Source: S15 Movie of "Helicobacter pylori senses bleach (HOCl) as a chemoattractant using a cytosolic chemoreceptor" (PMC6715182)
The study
The authors test how the stomach bacterium H. pylori responds to hypochlorous acid (HOCl, bleach), an oxidant made by neutrophils during inflammation. They combine biochemistry on purified chemotaxis signalling proteins with films of swimming wild-type and mutant bacteria.

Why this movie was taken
It is a control in the point-source assay. The bacteria are H. pylori strain G27 carrying a cheA mutation, which affects the histidine kinase CheA of the chemotaxis pathway. A glass micropipette holding 10 mM HOCl in 500 mM buffer (pH 6.7) is lowered into a swarm of motile bacteria and delivers a continuous, very gentle flow, meant to set up a microgradient without pushing the cells. Bacteria are filmed before and during treatment. Single grey-scale panel, no fluorescent marker mentioned; 40x objective, 37 °C, captured at 30 frames per second. The file may contain repeated frames. No clock or scale bar is visible in the two frames seen.

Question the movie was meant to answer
Does the number or distribution of cheA mutant bacteria in the field change when the HOCl source is present, and if so how?

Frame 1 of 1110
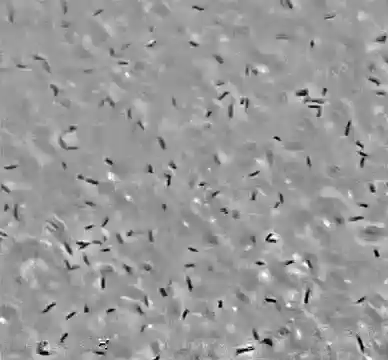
The bacteria are in what looks like their unbiased state: about a hundred rod-shaped *H. pylori* lie scattered across the field, pointing in every direction, with no dense cluster or cleared zone and no pipette evident. That fits the pre-treatment period. Sharp dark rods are cells near the focal plane, and paler blurs are probably cells above or below it, so swimmers can enter or leave the count by changing depth. A few touching rods may be dividing, sticking or crossing cells.

Each cell swims with a bundle of sheathed flagella at one pole. In wild-type *H. pylori*, chemoreceptors, including the cytoplasmic TlpD, control CheA through coupling proteins. CheA autophosphorylates and passes the phosphate to CheY, which binds the flagellar motor and promotes reversals. Changing reversal frequency as conditions improve or worsen biases the random walk. Without working CheA, cells typically still swim but rarely reverse, and receptor signals cannot reach the motor.

The HOCl source therefore tests whether any redistribution requires this relay. If it does, these mutants should stay dispersed; a change would point to flow, oxidant damage or a CheA-independent response. One still frame cannot show how many cells are motile.

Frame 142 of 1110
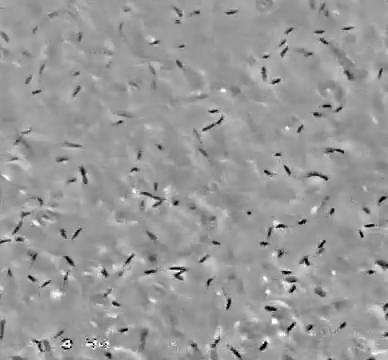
The *cheA* mutants are swimming vigorously, yet the population stays spread out. Almost no rod keeps its place over about 5 seconds (if no frames are repeated), while roughly a hundred cells remain in view, pointing in all directions. Cells leaving the field or focal plane are evidently balanced by arrivals. Motion in so many orientations argues against bulk drift, so the flagellar motors are probably powered by the proton motive force, which does not need CheA.

The group of touching rods noted earlier broke up within a second or two, so those were mostly swimmers crossing paths rather than dividing or stuck cells. A compact dark dot is probably a rod seen end-on as it swims through the focal plane, though a rounded cell is possible.

Dispersal here cannot be blamed on immobility. With no pipette visible, this is still probably baseline and does not yet test HOCl. Individual paths are too widely sampled to show whether reversals are rare.

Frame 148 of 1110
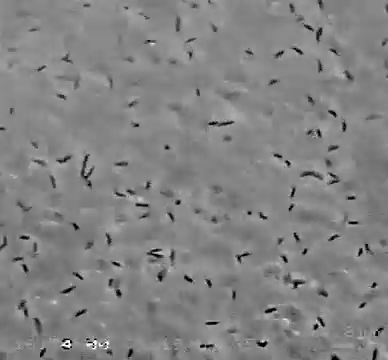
The mutants are running forward along smooth clockwise arcs with no visible reversal in the cells I could follow, as expected if loss of CheA leaves little phosphorylated CheY at the motor. A typical rod covers about two body lengths in a nominal 0.2 s, the fastest about three, turning its long axis steadily with the path. Across the baseline about nine in ten followed cells curve clockwise as viewed, even though they head different ways, so flow is an unlikely cause. A nearby surface would explain it: drag from the wall on the counter-rotating body and flagella bends runs into circles. In other work, *H. pylori* without CheY swims only in clockwise circles near a surface, because its flagella turn only counterclockwise (PMC7834020). These arcs therefore probably show motors locked in their default direction.

A few rods barely move and are probably stuck to the glass. The compact dot seen earlier also stays put, which favours a rounded or attached cell over a swimmer passing end-on.

Cells remain dispersed, with no HOCl response evident; the fading background patches are probably video processing, not departing cells.

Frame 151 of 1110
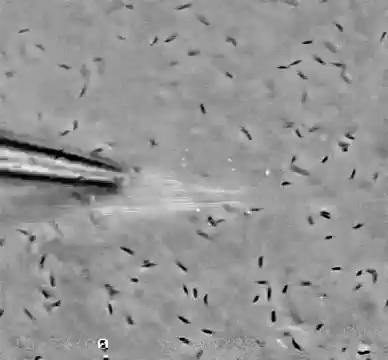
The *cheA* mutants now face the HOCl source and show no gathering at it. About a hundred rods remain in view, still pointing in many directions, with only a few pale cells beside the pipette tip. The pipette and an entirely new arrangement of cells appear within three frames, faster than these bacteria could swim there, so the movie has almost certainly cut from baseline to treatment. The time since HOCl delivery began is therefore unknown.

HOCl should be most concentrated at the tip and fall off as it diffuses and reacts with thiols and other molecules. Work on purified proteins links HOCl to TlpD through its zinc-binding domain, but without CheA that signal should not reach CheY or the motor.

Cells are sparse just ahead of the tip. Flow, disturbance by the pipette or oxidant damage could cause this, and so could chance; streaky compression there may also hide cells. Repulsion cannot be inferred yet. The rods show no common alignment, which argues against strong flow across the whole field.

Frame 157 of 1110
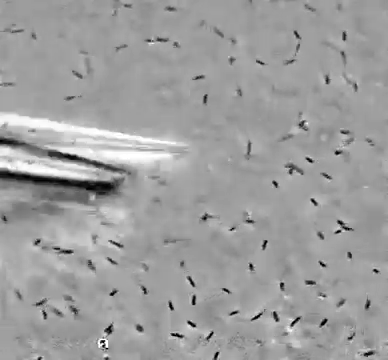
The *cheA* mutants keep swimming around the HOCl source without visibly gathering or fleeing, while the source itself is still being moved. Rods below and beyond the pipette change position in many directions, at the same pace as before treatment, so most flagellar motors are still powered. Any oxidant reaching these cells has not stopped them, although the dose at each cell is unknown.

The zone ahead of the tip remains sparse, with a few pale rods close to the opening. Two slower rods farther out shift mainly across the pipette's axis, in opposite directions, rather than being carried away from the tip, which argues against a strong jet there.

The bright pipette shape reaching some six body lengths beyond the fixed dark one is probably the pipette itself, still in motion; the dark one is probably its subtracted image. The pipette is thus sweeping through the very zone where cells are scarce, so displacement and stirring could explain the sparseness, and the HOCl gradient cannot yet be steady. A nominal 0.2 s is too short to judge redistribution.

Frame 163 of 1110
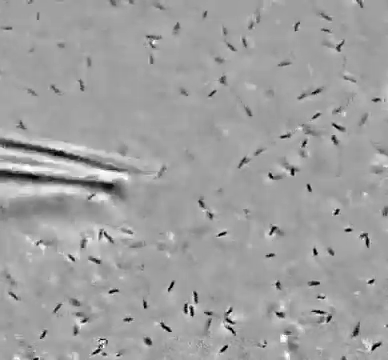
The *cheA* mutants still show neither gathering nor coordinated escape around the HOCl source. Two neighbouring rods below the tip part ways: one creeps toward the pipette and nearly stops, while the paler one slides steadily outward. A shared jet or a strong common repulsion should have carried both the same way, so independent swimming fits better, as expected if receptor signals cannot reach the motors through CheA.

A dark rod now sits just ahead of the opening and another beneath the pipette wall, both moving little over the last few frames. They could be stuck, swimming mostly in depth, or slowed by oxidant; poorly moving cells were present at baseline too, so this is not evidence of damage.

The bright pipette outline has drawn back by about two body lengths or more toward the fixed dark one. The withdrawing pipette probably uncovered the rod near the tip, and it has just vacated part of the zone ahead. That zone stays sparse but not empty, and about a hundred rods remain across the field.

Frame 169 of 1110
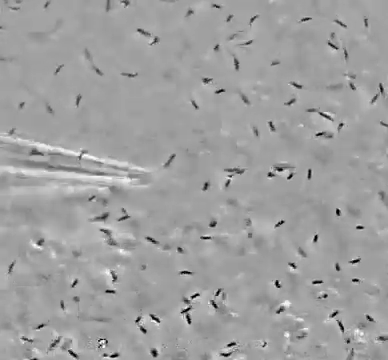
The *cheA* mutants swim both toward and away from the HOCl source, so there is still no shared attraction or escape. Below the tip, two rods advance on the pipette by one to two body lengths while a third swims outward past it. Beyond the opening, two neighbouring rods separate across the pipette's axis, one upward and one downward, which a strong jet should not do. This independent steering fits motors cut off from receptor input, though so short a sample cannot exclude a weak bias.

The rod just ahead of the opening now moves obliquely away along its own long axis, by rather more than a body length in a nominal 0.2 s. That is somewhat slower than its neighbours, so it is probably swimming; gentle flow might add to this. The rod beneath the pipette wall stays put and may be stuck.

The pipette is still drawing back, so the gradient is not yet steady. Two rods now show within its outline, probably passing above or below it and unmasked as its contrast weakens. Roughly a hundred cells remain dispersed.

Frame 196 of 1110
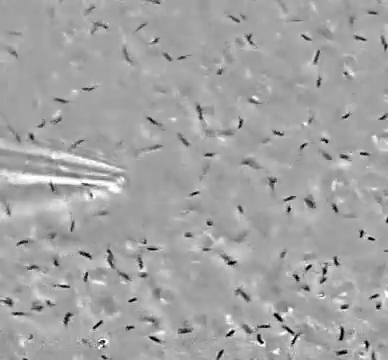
The *cheA* mutants keep mixing around the HOCl source, neither collecting at the tip nor emptying the field. About a hundred rods remain, in many orientations, and swimmers have replaced one another almost everywhere within a nominal second, so most motors still run.

The tip itself has drawn back by about two body lengths while a fixed speck on the glass and the slow rod ahead of the opening barely moved. This supports the suspected repositioning: the HOCl profile was probably still being re-established, and stirring may have disturbed it.

A gap persists just ahead of and below the opening, but rods have come to lie along both sides of the pipette and a few body lengths beyond the tip. Such close approach argues against strong, uniform avoidance, though the gap could still reflect gentle outflow, local oxidant damage or chance. The bacteria farther out do not line up or drift together, as expected if receptor signals cannot bias the motors without CheA.

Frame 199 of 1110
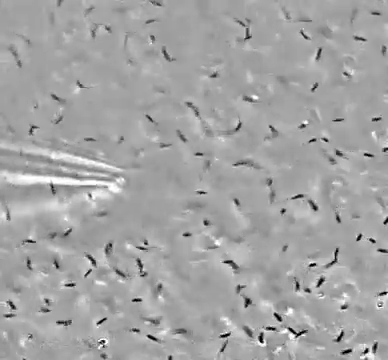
The *cheA* mutants keep swimming independently, and there is still no net movement toward or away from the HOCl source. Of two rods facing the opening, the upper one advances on the tip by most of a body length while the lower one shifts about half a length outward. Farther out, two neighbouring rods also appear to part, one outward and one inward. Outflow strong enough to carry cells should have swept each pair the same way, so self-propulsion explains this better, as expected if receptor signals stop short of the motors.

The loose group of rods far from the tip rearranges rather than tightening. Two of its members now meet end to end, probably crossing, and nothing suggests a refuge forming away from the oxidant.

The pipette now holds still, so a steadier HOCl profile may be starting to build. The gap ahead of it neither fills nor widens, but a nominal 0.1 s is too short to judge redistribution.

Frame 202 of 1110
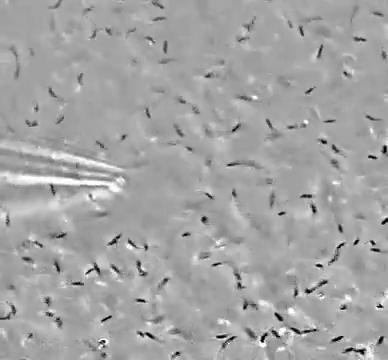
The *cheA* mutants hold their headings as they swim past the HOCl source, still with no shared response. The two rods facing the opening continue the divergent runs noted before: the upper one probably advances on the tip by another body length, while the lower one moves outward by most of a length. Farther out, one rod swims away from the tip and another runs sideways to that line. Persistence in such different directions suggests motors running steadily without reversals, as expected if little phosphorylated CheY reaches them, but the sample is too short to measure reversal frequency.

A rod just above the pipette also approaches the tip, so nearness to the source has not turned it back. The long curved shape farther out is probably a swimmer with a lingering image of its recent path, not a filamentous cell.

The gap ahead of the tip and the overall dispersal are unchanged. Swimming speed is the same as before treatment, roughly ten body lengths per second, so motor drive has not visibly fallen.

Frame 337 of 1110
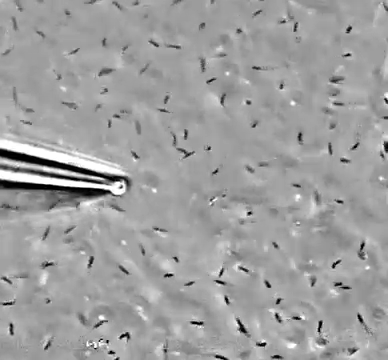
The *cheA* mutants stay dispersed over a nominal 4.5 s, the longest treatment interval so far, with no accumulation at the HOCl source and no evacuation of the field. Roughly a hundred rods remain in many orientations. Their local groupings form and dissolve, most visibly below the pipette, so crowding changes briefly without a lasting trend.

Different rods come within a body length or two of the tip's underside, and a few enter the sparse zone ahead before it empties again. That zone is therefore accessible, but it is truly thin: a strip about four body lengths long ahead of the opening holds on average 0.3 rods, against about one in the same place before treatment. Gentle outflow, local oxidant damage or lingering disturbance could explain this without CheA. Continued turnover shows that most motors keep running, which fits a swarm whose receptors cannot bias the motors.

The pipette's contrast jumps early in this interval while the cells and the tip carry on without a break. This is processing, not another cut or a move, so the source has been still since shortly before the interval began.

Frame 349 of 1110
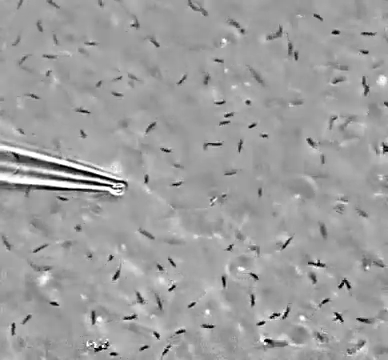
The *cheA* mutants approach and leave the HOCl source on independent paths, still with no shared response. One rod starts just above the tip and swims across the front of the opening, bending gradually clockwise as the baseline swimmers did. It slows to about half its pace there but neither turns back nor stops, so its motor stays powered close to the source, although its distance in depth is unknown. A second rod, farther out, probably advances toward the tip. A third slides steadily outward from beneath it, covering about four body lengths along its own long axis without reversing. That is ordinary swimming speed, so flow is not needed to explain it.

The zone ahead of the opening can be crossed, so nothing bars cells from it, even if few are there at once. About a hundred rods remain dispersed, as expected if HOCl sensing cannot reach CheY without CheA.

The pipette's shading fades while its tip stays put, and rods appear within its outline, unmasked by the weaker contrast.

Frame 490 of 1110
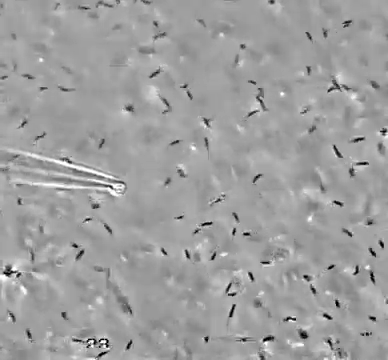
The *cheA* mutants keep swimming and stay dispersed through a further nominal 4.7 s, with no gathering at the HOCl source. About a hundred rods remain, and their loose groups dissolve and re-form elsewhere. This turnover shows that most motors still run, so the oxidant has not halted the population, as expected of swimmers whose receptor signals stop short of the motor.

The gap ahead of the opening persists. A few rods come near early in this interval, but then the space stays nearly empty for at least three body lengths, with two rods back at its edge now. The strip ahead holds on average 0.2 rods, against about one before treatment and 0.7 in a matching strip far from the pipette, so chance alone is not convincing. Gentle outflow or local oxidant damage could explain it without CheA, and no rods visibly stall at its border. Rods still lie beneath and above the pipette, so avoidance is not uniform.

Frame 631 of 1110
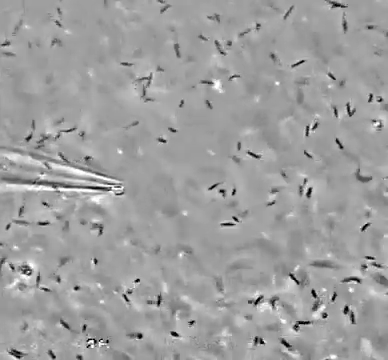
The *cheA* mutants are still mixing freely around the HOCl source. They have neither gathered nor left over another nominal 4.7 s, with roughly a hundred rods still in view and in many orientations. Most motors must still be powered, because nearly every rod has been replaced by another, and a chain of rods that forms below and beyond the tip is gone within about a second. A compact dark cell some eight body lengths below the shaft hardly moves for several seconds, so it is probably attached or rounded; cells closer to the pipette come and go.

The gap ahead of the opening is dynamic but persistent. Rods come within about two body lengths of the tip early and again midway, yet the strip ahead is empty about nine-tenths of the time, and the gap now stretches some six lengths, with several rods at its far edge. Cells do enter, but stay briefly. Meanwhile several rods lie just above the pipette shaft, so there is no all-round avoidance. Gentle outflow ahead of the opening could produce this thinning, but CheA-independent repulsion and local oxidant damage remain possible.

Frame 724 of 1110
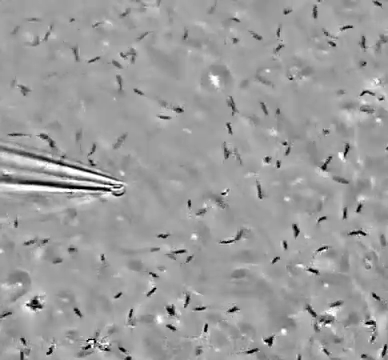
The *cheA* mutants neither gather at the HOCl source nor abandon it over a further nominal 3 s. About a hundred rods stay dispersed and keep replacing one another, so most motors remain powered, as expected of swimmers whose receptors cannot bias the motors without CheA.

The sparse zone around the tip changes shape as cells pass through. Early on, several rods come within about two to four body lengths above and ahead of the opening, and another later lies just below it. Now the nearest cell ahead is about five lengths away and the space beneath the tip has also thinned, while rods still lie close above the shaft.

A dark clump, probably aggregated cells or debris, moves about four body lengths away from the pipette. Weak flow or attached swimmers could move it, but at roughly one length per second this is far slower than swimming.

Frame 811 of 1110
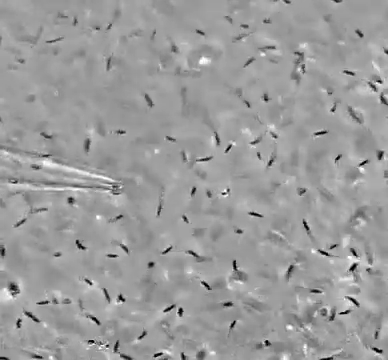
The *cheA* mutants stay dispersed for another nominal 3 s, and swimmers re-enter the thin zone around the HOCl source. Early on, one rod comes within about two body lengths of the opening. Others later appear just beneath the tip, and the nearest rod ahead is now about three lengths away rather than five. A group of rods that forms farther out breaks up again in under a second. Most motors therefore still run, with no sign that receptors are steering them.

Late in the interval, a bare patch about as wide as the gap opens far from the pipette and is soon re-entered. Random swimming can make such brief gaps, but the one at the opening keeps returning to the same place, so chance alone does not explain it.

The dark clump now turns and travels back toward the pipette's base. The swimmers as a group show no net drift, so bulk flow is unlikely; attached or colliding cells probably push the clump along, at well below swimming speed.

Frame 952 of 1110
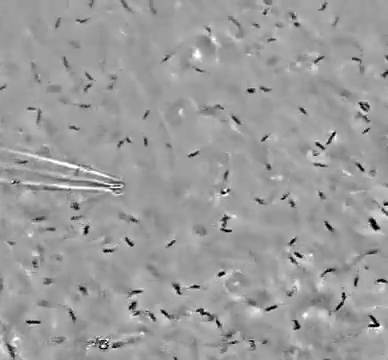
The *cheA* mutants keep mixing around the HOCl source over another nominal 4.7 s, without accumulating at it, and the thin zone partly refills. Three to six body lengths from the opening, rods are now almost as dense as before treatment; only the space directly ahead is still often empty. Swimmers pass close to the opening: midway, a dark rod sits within about a body length of the tip, and later several rods line its underside. Refilling with no change at the source argues against a steadily growing repelled or damaged zone, though it could also mean the outflow has weakened.

Clusters farther out, including a fan of rods meeting at one point, are gone within a second, so they were probably crossing paths, not cells collecting. About a hundred rods remain. They are somewhat denser on the side below the pipette, but this unevenness was already there at baseline and is not centred on the tip.

Most motors therefore still run, with no sign that receptor signals steer them without CheA.

The dark clump moves toward the pipette and then back, so attached or colliding swimmers probably push it.

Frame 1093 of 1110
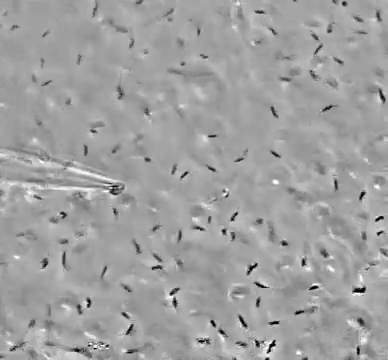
The *cheA* mutants end much as they began treatment: swimming and dispersed, with no collection at the HOCl source and no lasting field-wide evacuation. Over a nominal 4.7 s, rods pass within about one or two body lengths above the tip, and one now lies just below it. The space straight ahead is still thin, but several rods face it from three to five lengths away. A knot of rods beyond the tip disappears within a second, so those cells probably crossed paths. About a hundred rods remain, close to baseline.

Continuing turnover shows that most motors still run. This fits HOCl sensing failing to reach CheY without CheA. In the companion wild-type movie the same kind of source raises the number of cells in view by more than half, while buffer alone does not; nothing similar happens here, so recruitment probably needs CheA. A small bias remains possible.

Rods stay denser below the pipette than above it, as before treatment. Many of those above look paler, so focus may contribute.

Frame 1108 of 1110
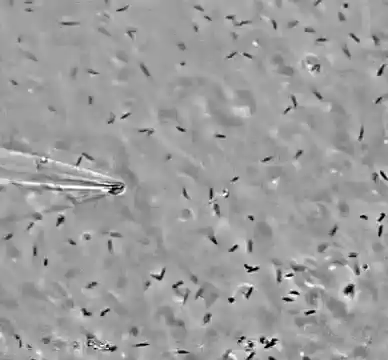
The *cheA* mutants end the movie still swimming and dispersed, with no net shift toward or away from the HOCl source. One rod far beyond the tip runs about three to four body lengths in a nominal 0.5 s without a visible reversal. Its path lies mainly across the line to the source and bends gently clockwise, like the baseline swimmers. A steady run of this kind is expected if little phosphorylated CheY reaches the motor, though one short track cannot establish a reversal rate.

The rod just below the tip has gone, and the nearest cell straight ahead is about five lengths away. This is within the fluctuations seen before, so it is not a new clearing.

Not all touching rods are crossing paths: one pair farther out meets end to end and apparently stays together, pivoting almost in place. These cells have probably collided or briefly stuck together. About a hundred rods remain, so apart from the local thinning ahead of the opening, no CheA-independent effect is evident here.

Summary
*H. pylori* normally steers when receptors control CheA, which phosphorylates CheY; CheY-phosphate then changes how often the flagellar motors reverse. In other work, the receptor TlpD links HOCl to this relay. These *cheA* mutants can power their motors but should be unable to steer by it.

From 0 to about 4.9 s, before treatment, roughly a hundred rods swim in all directions at about ten body lengths per second, nearly all on smooth clockwise arcs. At about 5.0 s the movie cuts to treatment, so the time since HOCl delivery began is unknown. The pipette is still moving then: it draws back about six body lengths and settles by about 5.9 s, while neighbouring cells take independent paths toward, away from and across the tip. From about 7 to 37 s, cells keep replacing one another at unchanged speed, and temporary groups form and dissolve. The space ahead of the opening is thin until about 27 s, although cells repeatedly enter it, and then partly refills. At 36.9 s about a hundred rods remain dispersed.

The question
No large, sustained change in number is visible. About a hundred *cheA* mutants are present before treatment (frames 1–148) and through frames 151–1108, with no accumulation at the source or general escape from it. Counted the same way, wild-type cells in the companion movie rise from about 73 to 120 with HOCl and stay near 70 with buffer. Recruitment by HOCl therefore appears to need CheA, as expected if HOCl sensing cannot otherwise reach CheY.

The one change in distribution is local: a strip about four body lengths long ahead of the opening holds 0.1–0.4 rods on average during treatment, against about one before. The movie answers clearly for large effects. A small bias, the exposure time and variation between replicates remain open, since each condition is one film.

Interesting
1. Cells are scarce directly ahead of the opening. Within about three body lengths the few tracked swimmers move outward on average, but not farther away, which suggests weak local outflow; the pipette's own movement through this zone may have started the thinning. Local oxidant damage or repulsion without CheA is not excluded. I am confident of the thinning, but unsure of its cause. Buffer-only and no-flow pipettes with *cheA* cells, and tracer beads, would separate these.

2. More than nine in ten tracked cells curve clockwise as viewed, at baseline and near the tip alike, and reversals are several times rarer than in the wild-type companion movie, where cells curve both ways. Flagella locked in their default counterclockwise rotation, swimming near a surface, would explain both; *H. pylori* lacking CheY also makes only clockwise circles (PMC7834020). Confidence is high for the handedness, moderate for the cause. Tracking at the upper and lower glass should show opposite handedness if surfaces cause it.

3. Swimming continues at normal speed close to the HOCl source. Cells may tolerate brief exposure, or HOCl may be rapidly diluted and consumed. I am confident that motility persists in the population, but not about the dose individual cells received. An HOCl-sensitive probe and uniform, known doses would test this.

